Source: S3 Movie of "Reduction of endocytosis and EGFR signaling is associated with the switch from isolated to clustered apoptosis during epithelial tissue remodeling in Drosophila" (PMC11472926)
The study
During metamorphosis the LECs of the abdomen die and are replaced by adult precursor cells (histoblasts). The authors image this in living pupae and test how EGFR/ERK signalling and endocytosis relate to LEC death.

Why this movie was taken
It is the optogenetic experiment. LECs express OptoDRONC, a light-activated tool that triggers caspase activation, under pnr-GAL4. Pupae were dissected at about 16 h after puparium formation and kept in the dark. A small elliptical region centred on one nucleus (25 by 5 µm; cyan ellipse where drawn) was exposed to 488 nm light three times, 15 s each, 5 min apart. Left panel: merge; right panel: miniCic::mScarlet alone. Green is a nuclear far-red marker (nls::mIRFP). Magenta is miniCic::mScarlet, an ERK activity reporter: nuclear when ERK activity is low, cytoplasmic when it is high. Confocal stacks every 5 min; the clock (h:min, relative to exposure) runs from -00:05 to 02:30. Scale bar 25 µm.

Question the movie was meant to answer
After the light exposure, what happens to the LECs in and around the exposed region, and does the nuclear miniCic signal change in any of them, where and when?

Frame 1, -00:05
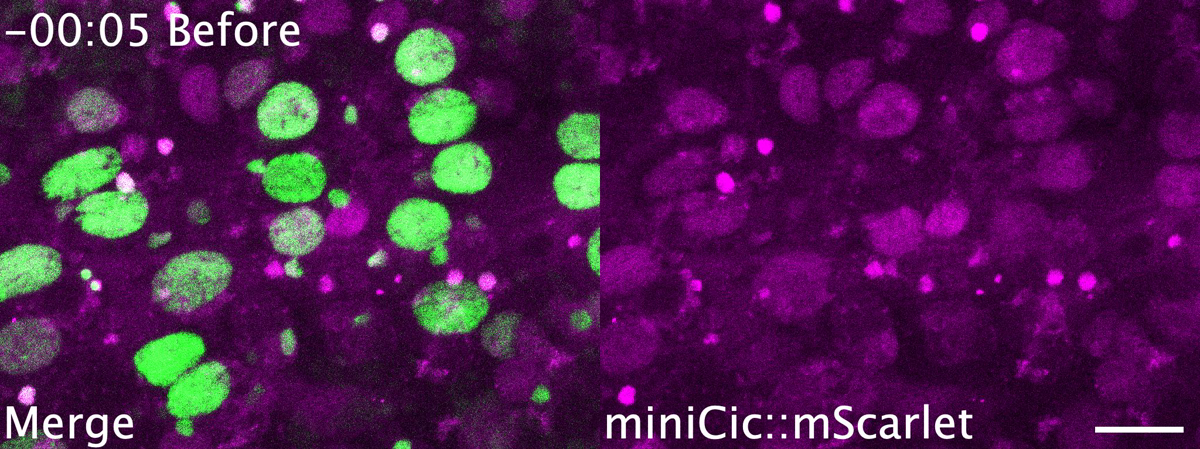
The tissue is the dorsal abdominal epidermis of a pupa, a sheet of larval epidermal cells (LECs) that histoblasts will replace as the adult abdomen forms. LECs are known to be polyploid and up to about 70 µm across [PMC3314956], and they fit that here: most nuclei are about 17 to 24 µm long, some nearly touching in pairs or rows although each serves a broad cell. LECs constrict, leave the sheet and die one by one in normal development, so each death is a potential signal to the survivors. OptoDRONC lets light start the caspase cascade in a chosen cell, and miniCic then reports ERK activity in that cell and around it. When ERK is active, it phosphorylates the sensor, which leaves the nucleus.

Before exposure, the LECs look intact, with smooth, well-bounded nuclei that retain nls::mIRFP, and no cell is visibly collapsing. MiniCic is typically about 1.6 times brighter in the nucleus than in nearby cytoplasm, so ERK activity is probably low in many cells, but the level is not uniform. In the middle LEC of the central row, nuclear miniCic merely equals the cytoplasm, while both row-mates reach about twofold; that cell has more active ERK or little usable reporter. Expression and focal depth also affect brightness, so each nucleus is best compared with itself over time. The small, intense miniCic bodies are too small for LEC nuclei and may be debris or material in haemocytes, so they should not be read as ERK-low cells.

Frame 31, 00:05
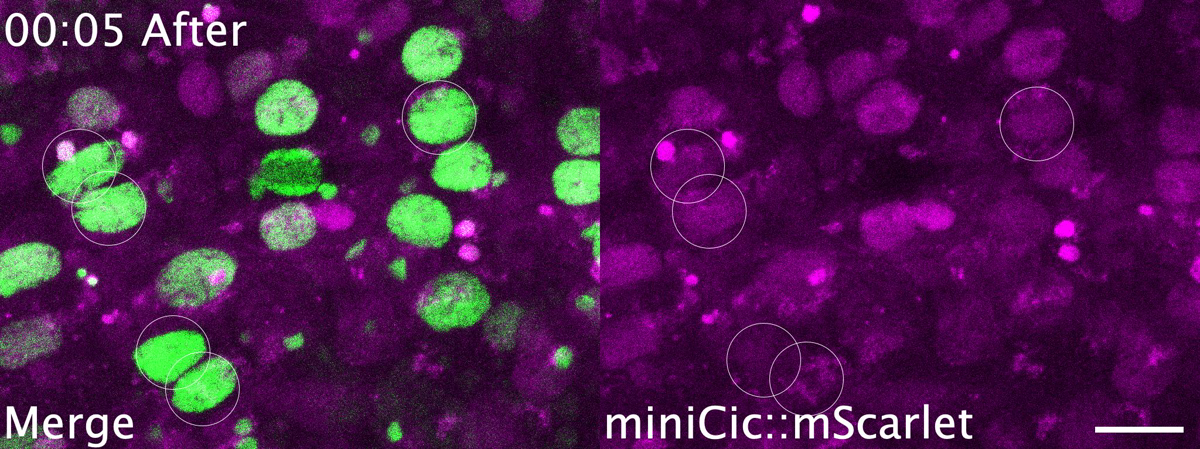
The exposed LEC has had its caspase switch triggered but has not visibly begun to die. In OptoDRONC, 488 nm light is expected to cluster Dronc, the initiator caspase, which then activates the effector caspases. The targeted nucleus keeps its size and outline, with no shrinkage or fragmentation, so any caspase activity is still upstream of collapse. The dim band across its nls::mIRFP matches the narrow illuminated strip, and miniCic there has dropped by about half while the rest of the field is unchanged, so bleaching is the most likely cause. It should not be read as ERK activation, especially since this nucleus already lacked miniCic enrichment before the light. A band that stays sharp suggests that some nuclear marker exchanges slowly.

The LECs next to it stay in place with intact nuclei, and their nuclear miniCic remains about twice the cytoplasmic level, so the light has provoked no immediate ERK response in them. The five circled LECs lie farther off, roughly 45 to 65 µm from the exposed nucleus, and they differ: three hold moderately nuclear miniCic, consistent with low ERK activity, while the adjoining pair farthest from the row has little enrichment and may have more active ERK or less reporter. The small bright bodies have moved between the nuclei, which favours haemocytes or mobile debris.

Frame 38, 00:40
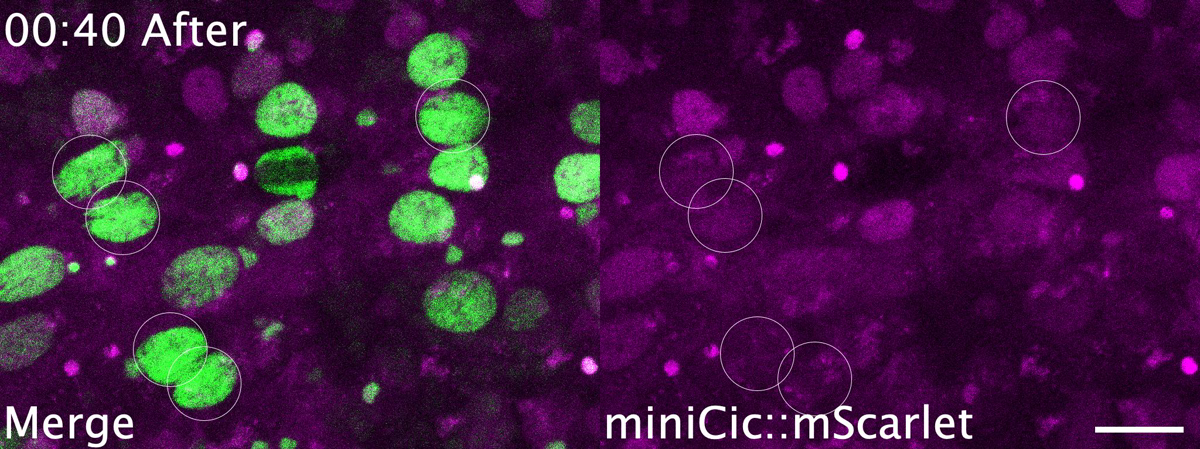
Several LECs are beginning to raise ERK activity while every LEC nucleus is still whole. By 00:40 nuclear miniCic has slipped in one row-mate of the exposed cell (from about 2.3 to 1.75 times cytoplasm), and in LECs on both flanks. Their cytoplasm dims much less than their nuclei, so this looks like the start of export as well as fading. It is not yet general: the other row-mate still holds strongly nuclear miniCic, and an LEC near the circled pair on one flank is even more nuclear than before.

The exposed LEC is still in a latent phase 40 minutes after exposure, with a nucleus that keeps its outline and its place in the row. The band across its nls::mIRFP has deepened since 00:15 more than neighbouring nuclei have faded, so one bout of bleaching may not explain it all; slow loss or redistribution of marker is possible. MiniCic is still depleted in and around this nucleus, so ERK activity cannot be read reliably in this cell.

The circled LEC on the opposite flank starts to lose nls::mIRFP from one side of its nucleus at about 00:40, possibly an early sign of damage.

Small marker-positive bodies change shape and slide across LECs. One briefly looked like a pointed nuclear protrusion but then separated, leaving the nucleus smooth, so this was not fragmentation. Migrating haemocytes, perhaps carrying engulfed material, are a likely explanation.

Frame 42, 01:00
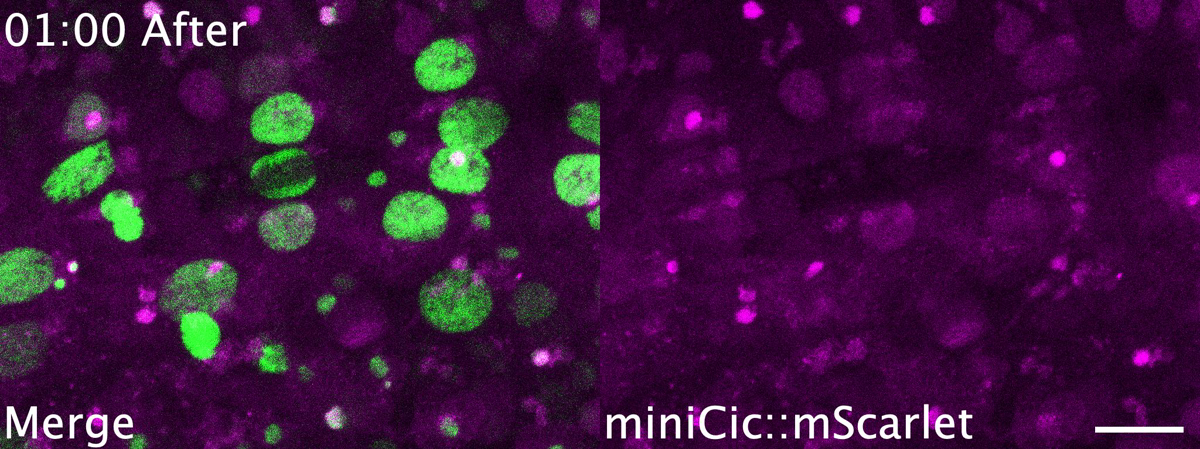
Two things now happen together: LECs outside the exposed strip die, and the survivors export miniCic from their nuclei, which reports rising ERK activity. Three circled LECs collapse, mostly within 10 minutes: one nucleus on the exposed cell's flank indents by 00:55, then becomes a compact bilobed body, while the adjoining pair separates and leaves a small dense nucleus and a smaller remnant, probably one from each cell. Such rapid condensation is typical of effector-caspase apoptosis. MiniCic-bright bodies contact these cells, so haemocytes may be starting engulfment. A fourth circled nucleus is narrow but whole. The fifth, on the opposite flank, still has its outline but loses about half its nls::mIRFP on one side while its neighbours stay bright, so it is probably failing.

Across the surviving LECs, the typical nucleus-to-cytoplasm ratio of miniCic falls from about 1.65 to 1.25. Cytoplasmic signal barely drops, so fading alone does not fit; one row-mate of the exposed cell lags, losing its nuclear signal mainly after 00:55. In the fly notum, sporadic deaths likewise trigger transient EGFR-ERK activity around them [PMC10108703]. Here the decline began by 00:40, before the first nucleus indented, so the signal may come from cells still in early death. Nuclear miniCic does not rise in the collapsing cells.

The exposed LEC remains uncollapsed. Distance from the strip favours developmental death, although stray OptoDRONC activation is possible.

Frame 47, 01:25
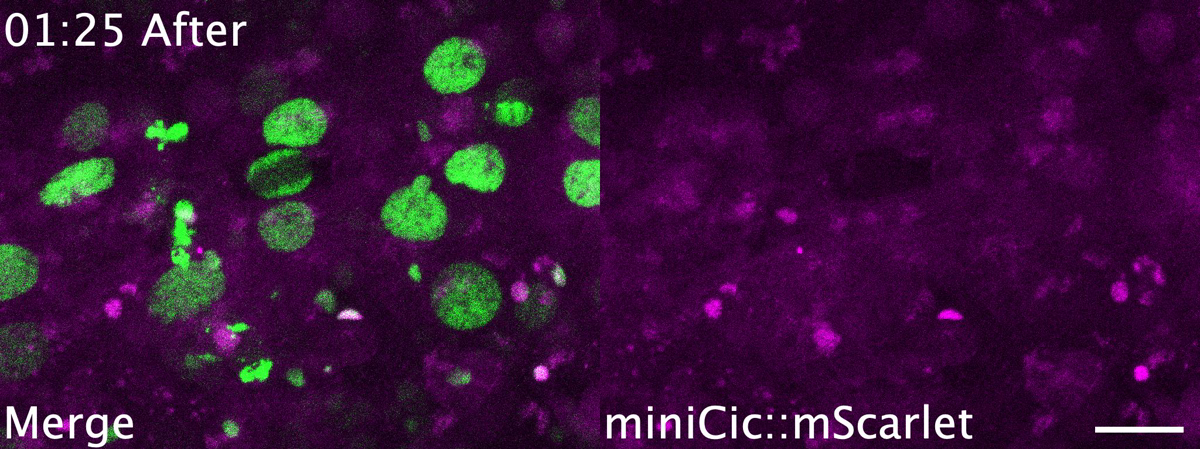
Nearly all surviving LECs have now lost nuclear miniCic, so ERK activation has become field-wide while the dying cells disassemble. The exposed cell's two row-mates fall from about twofold enrichment to 1.1 to 1.2, and LECs on both flanks do the same while their nuclei and nls::mIRFP persist. No nucleus shows a convincing rise. This is consistent with ERK activation spreading from the deaths, as in other epithelia, where ERK activity runs outward from apoptotic cells through healthy neighbours [PMC11308913], though the movie does not show the sender.

The bilobed nucleus splits by about 01:10 and breaks into smaller pieces that move between surviving nuclei; the other compact body elongates, and by 01:25 irregular chains and clusters remain. MiniCic-positive bodies lie against several pieces, so haemocytes are probably engulfing and carrying them. The fading circled LEC, about 50 µm from the exposed cell on the opposite side, condenses from about 01:10 and is a displaced, broken body by 01:20, some 30 minutes after its nuclear marker began to fail. Death is scattered rather than spreading outward from the strip. The buds on two rounded nuclei change between frames and are probably overlying debris.

The narrow circled nucleus is still whole but thins further, from about 14 to 12 µm across, which may be an early step toward collapse. The exposed LEC also persists.

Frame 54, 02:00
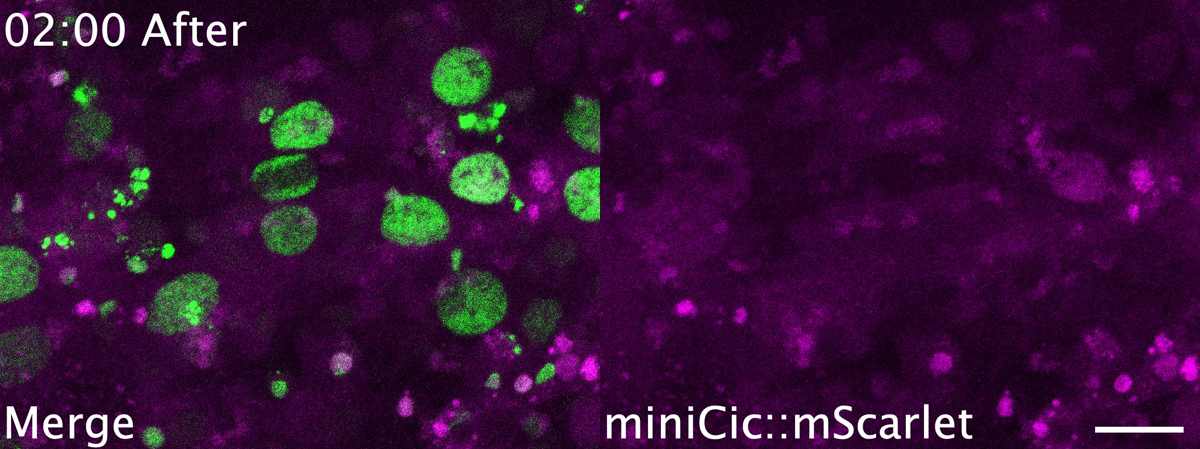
Two LECs now diverge: one dies, while another apparently loses ERK activity without collapsing. The narrowed LEC, on the same flank as the earlier deaths, indents by 01:30, shortens to a wedge by 01:35, is a compact, hollowed body by 01:45, and scatters into small pieces by 02:00. Its thinning therefore preceded collapse by at least 30 minutes. MiniCic over it brightens only slightly and in patches that separate from the nucleus, so there is no clear nuclear rise before it dies.

On the opposite flank, an LEC roughly 55 µm from the exposed cell, beside the fragments of a dead neighbour, regains nuclear miniCic from about 01:35, distinct by 01:45 and about 1.8 times cytoplasm at 02:00, its level before exposure. This opposes the field's fading, so bleaching cannot explain it. ERK activity has probably fallen back to baseline after a rise of less than an hour, which could remove a survival signal, but the nucleus is still smooth and full-sized. Bright miniCic bodies gather nearby, probably haemocytes clearing debris.

Most other survivors stay in the ERK-active state, with nuclear miniCic at or barely above cytoplasmic level. Recovery is therefore a local, cell-by-cell event so far. The exposed LEC and its row-mates remain intact.

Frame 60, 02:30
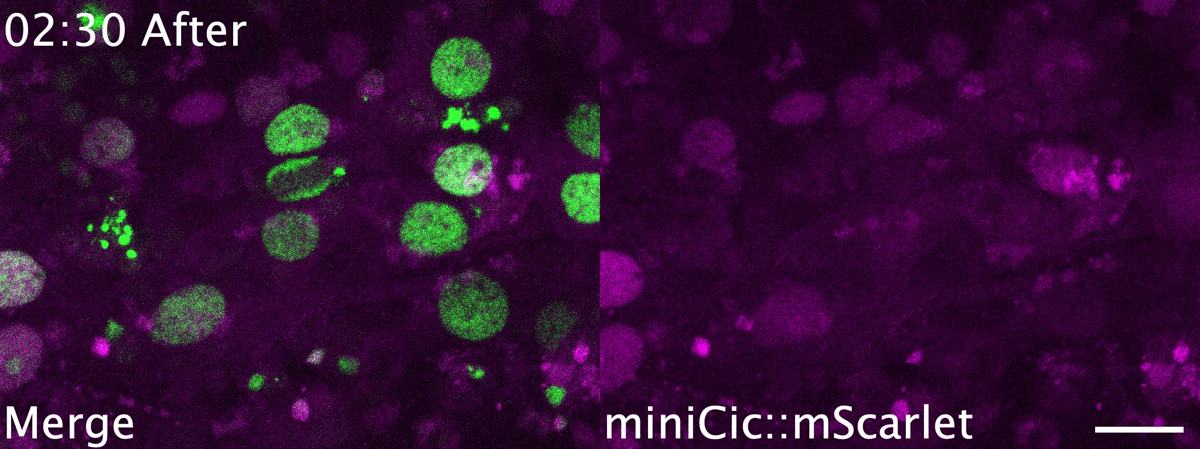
ERK activity now appears to fall in more LECs, ending the field-wide rise cell by cell. Two LECs at the far edge of the flank with the earlier deaths gain nuclear miniCic from about 02:05 and are distinct by 02:20; by 02:30 they reach about 2.9 and 2.2 times cytoplasm, above their starting levels. Their nls::mIRFP stays level meanwhile, so focus alone is unlikely. The elongated LEC nucleus nearby recovers, as does a dim one beside the earlier deaths, and several nuclei almost without nls::mIRFP reappear in miniCic. The exposed cell's two row-mates have only begun to recover, at about 1.4 and 1.3. This fits the end of an ERK pulse set off around the deaths, or a withdrawal of survival signalling.

The first LEC to regain nuclear miniCic has kept its nucleus for nearly an hour since, so lower ERK does not force rapid death; its late bright patch is probably an overlying haemocyte, whose vesicle-like cluster has crossed several LECs. Scattered nuclear pieces gather into one cluster, consistent with engulfment.

No further LEC clearly collapses. The exposed LEC's nucleus is flatter, about 13 µm across against 16 µm before exposure, but one row-mate has flattened almost as much, so this is not a specific sign of death. Its nucleus remains whole, with miniCic back only to cytoplasmic level; the point at its end is probably passing debris.

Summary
Larval epidermal cells (LECs) die through caspases, and histoblasts then replace them. OptoDRONC lets light start this caspase cascade, while miniCic reports ERK activity. The exposed LEC kept a whole nucleus to 02:30, flattening only as much as a neighbour did. Five LECs outside the strip died: three on one flank collapsed by 01:00, one on the opposite flank at about 01:10–01:20, and the last between 01:30 and 02:00. Two gave early signs: one nucleus lost nls::mIRFP from one side from 00:40, another thinned for at least half an hour. Nuclei condensed and fragmented, and probable haemocytes gathered the pieces.

Around these deaths the survivors passed through a transient ERK rise. Their nucleus-to-cytoplasm miniCic ratio fell from about 1.65 to 1.25 between 00:40 and 01:00, and reached about 1.0 by 02:00. One LEC recovered from about 01:35, and others from about 02:00. The authors' companion movie, with the same exposure but no deaths, fades as much yet keeps a ratio of 1.6–1.8, so bleaching does not explain the loss and light alone did not cause it there.

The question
The exposed LEC does not collapse within 2.5 h, and its ERK activity cannot be read: its nucleus lacked miniCic enrichment before exposure, and the light halved what was there. Five circled LECs, roughly 45–65 µm away, die between about 00:50 and 02:00, none with a clear nuclear miniCic rise before collapse. Survivors on both flanks, and both row-mates of the exposed cell, lose nuclear miniCic from 00:40, mostly by 01:20. It returns first beside a dead LEC (01:35–02:00), then on the other flank (about 02:00–02:30), while the row-mates have barely begun to recover. Frames 00:40, 01:00, 01:25, 02:00 and 02:30 show this best. Without an unexposed or OptoDRONC-free control, the movie cannot show that light caused the deaths.

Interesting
1. Nuclear miniCic began to fall by 00:40, about 15 minutes before the first nucleus indented. Dying cells may signal, or pull on their neighbours, before their nuclei condense; in the fly notum, EGFR/ERK pulses near extruding cells can reverse caspase activity [PMC13687027]. Confidence is high for the fall, moderate that it precedes condensation, and low for the cause. A live caspase sensor with cell outlines, and EGFR inhibition, would test it.

2. Recovery was staggered by more than 30 minutes between LECs, and the earliest to recover kept its nucleus for nearly an hour. ERK decline therefore does not commit a cell to die quickly. Confidence is high for the recovery and low for what sets its timing. Mapping recovery against distance from each death, over many deaths, would test it.

3. The dim band in the exposed nucleus deepened until about 00:45 and then stayed for the rest of the movie. Some nls::mIRFP may bind polyploid chromatin, or exposure may have damaged nuclear mobility. I am confident of the persistence, not the cause. Bleaching LECs without OptoDRONC, alongside a freely diffusing nuclear marker, would separate these.

